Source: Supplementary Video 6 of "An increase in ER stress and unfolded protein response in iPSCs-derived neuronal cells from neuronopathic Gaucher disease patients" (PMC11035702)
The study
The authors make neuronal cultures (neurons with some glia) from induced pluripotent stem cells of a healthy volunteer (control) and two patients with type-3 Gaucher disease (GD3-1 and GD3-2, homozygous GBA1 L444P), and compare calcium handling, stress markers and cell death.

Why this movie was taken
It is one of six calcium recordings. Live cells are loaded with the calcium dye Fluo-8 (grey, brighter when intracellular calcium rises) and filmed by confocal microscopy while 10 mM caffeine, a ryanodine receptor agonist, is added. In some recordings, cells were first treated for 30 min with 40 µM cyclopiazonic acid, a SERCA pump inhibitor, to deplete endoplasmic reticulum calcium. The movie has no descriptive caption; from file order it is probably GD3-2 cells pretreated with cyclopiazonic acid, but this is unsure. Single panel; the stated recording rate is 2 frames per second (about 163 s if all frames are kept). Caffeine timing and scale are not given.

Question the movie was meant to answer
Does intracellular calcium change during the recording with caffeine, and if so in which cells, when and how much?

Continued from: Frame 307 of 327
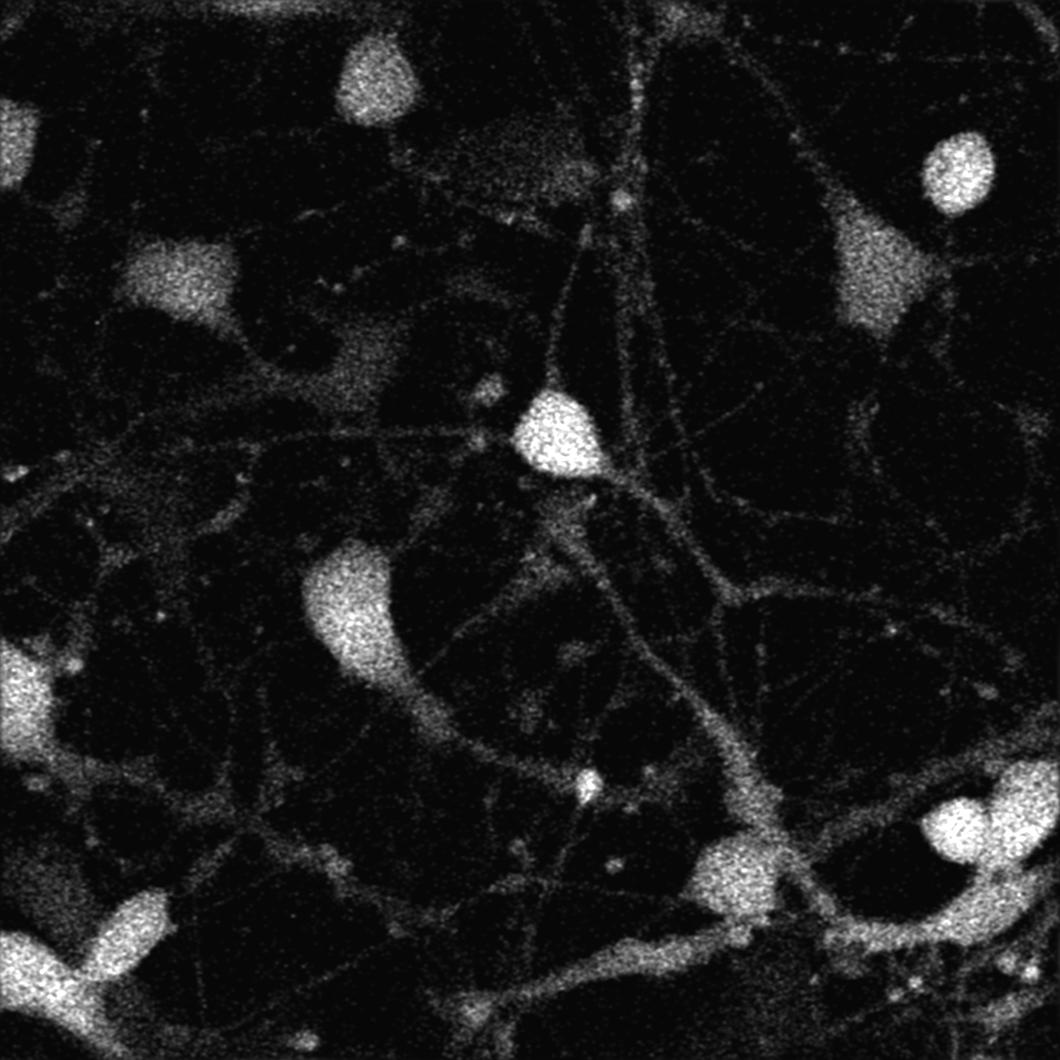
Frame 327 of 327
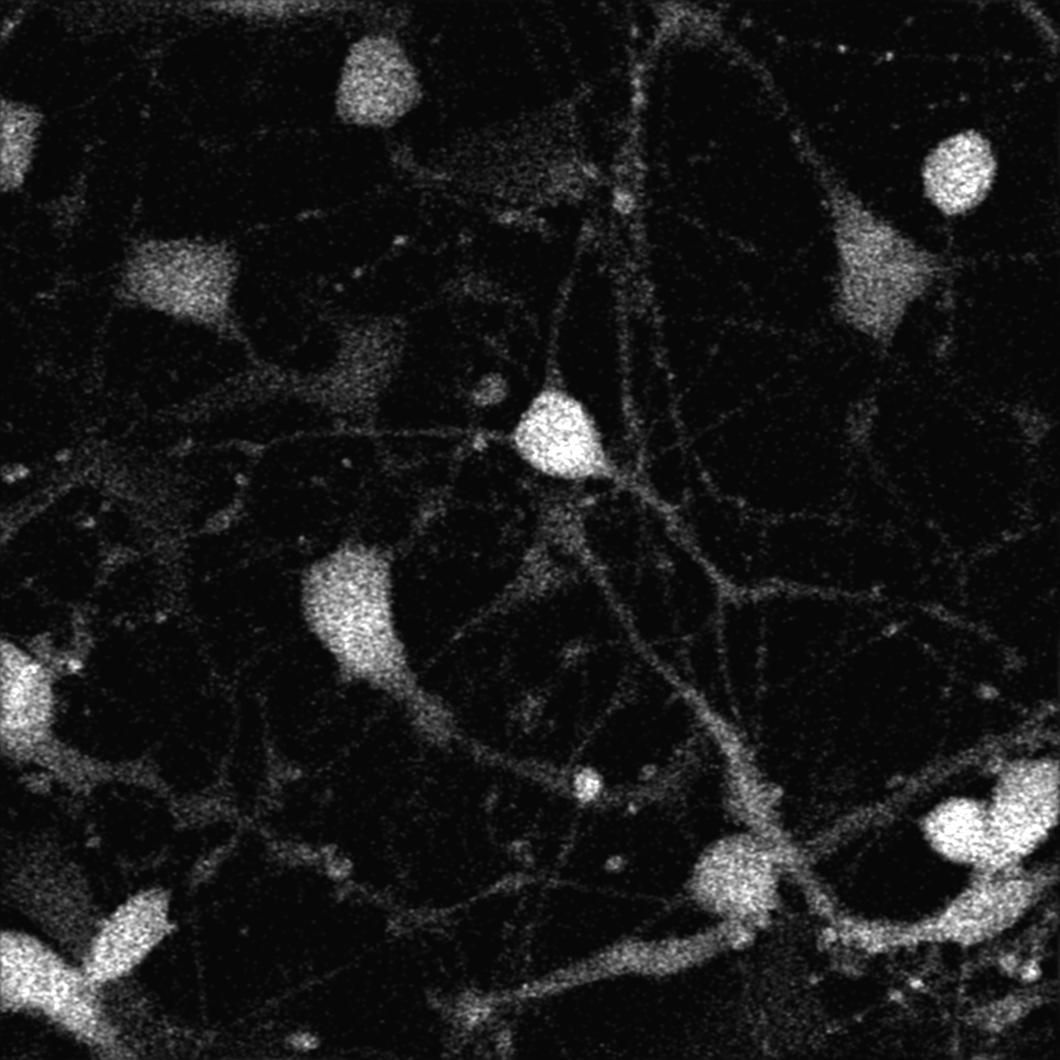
The neurons finish the recording at about 163 s with no late calcium rise or spreading wave. The central, tapering and triangular neurons and the cells beside the bundle each hold their level through this last 10 s. The small cell near the bundle remains about 18 percent above its baseline without rising further, and it separates less sharply from its neighbour, which fits a small focal shift better than fusion.

Across the movie, then, no soma shows the large, delayed rise expected from caffeine acting on a loaded store. The disturbance near frame 26 beaded neurites, displaced loose spheres and stepped somatic Fluo-8 up by about 5 to 17 percent. That step peaked at once and was reversed in most somata over about 5 to 25 s; many ended 5 to 15 percent below their start. A small calcium entry could contribute to the step, but focus and shape changes could account for it. If caffeine was added then, a cyclopiazonic acid-drained store is the likeliest explanation, supported by the strong rises in companion recordings that are probably uninhibited. Without a positive control in these same cells, such as ionomycin, unresponsive ryanodine receptors cannot be excluded.

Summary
Resting neurons balance calcium entry and leak against removal by SERCA and plasma-membrane extrusion. Caffeine opens ryanodine receptors, so Fluo-8 should brighten if the store is loaded. Cyclopiazonic acid blocks SERCA and lets the store leak empty.

If every frame was kept, these neurons held steady calcium and mostly smooth neurites for 12 s. At frames 26 to 27 (about 13 s) one disturbance, probably a solution addition, stepped somatic Fluo-8 up, beaded thin neurites and swept loose spheres along for about 3 s. The somatic step then faded in most cells. The branch descending past the central neuron beaded without losing dye, then lost half its signal at frames 33 to 34, probably by leaving the optical section. The arching process near the upper-left somata smoothed more gradually, by about frame 76 (38 s). Some somata, not all, rounded, most strongly around frames 60 to 76 (30 to 38 s), then partly regained their shape by frame 184 (92 s). Focal drift and bleaching may explain much of the later slow fading.

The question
Intracellular calcium shows no large caffeine-like rise in any well-defined soma, and no wave crosses the network. Frames 1 to 25 give the baseline. At frames 26 to 27 most somata step up by about 5 to 17 percent; this begins to fall from about frame 35, and many end 5 to 15 percent below baseline. A small calcium entry may contribute, but the near-simultaneous step also fits focus or shape change, and saturation hides part of the signal in the brightest cells. A broad dim cell, probably glial, gains about 35 to 70 percent of its weak signal by frame 32, which could also be focal.

Two companion recordings, probably the patient lines without inhibitor, show a similar small step at addition. After about 10 s they show a rise that exceeds 25 percent in over two-thirds of cells and peaks about 30 s after addition. That delayed phase is absent here. If caffeine arrived near frame 26, a store drained by cyclopiazonic acid fits best. Unresponsive ryanodine receptors would look the same, and treatment, line and caffeine timing are inferred.

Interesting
First, beading, rounding and the Fluo-8 step follow one disturbance, but on different clocks: about 1 s for the step and beading, about 20 s for rounding. Buffer puffs bead cultured axons within 5 s, with TRPV4 calcium entry proposed as the trigger (PMC7886671), and osmotic swelling could round the somata. I am confident that the changes are real, less so of the cause. Test it with osmolarity-matched vehicle, gentle flow, a TRPV4 blocker, z-stacks and a volume dye.

Second, a swelling where a thin neurite crosses the tapering neuron's process brightened more than threefold between about frames 60 and 205 (30 to 102 s), then dimmed slightly. It could be a filling varicosity with raised calcium, stalled cargo, or a bead coming into focus as the crossing neurite cleared. Confidence in the cause is low. Use z-stacks, a calcium-insensitive dye and labels for mitochondria and tubulin.

Third, two cells departed slowly from the rest: the large lower-left cell was about 15 percent above baseline at frames 66 to 100, and the small cell beside the bundle reached about 18 percent above it by frame 270. They may have weaker calcium control under SERCA block, or have changed depth or shape. No brief spontaneous transients were evident in the neuronal somata. Test with a ratiometric dye, calcium-free medium and potassium depolarisation, comparing control and patient lines.

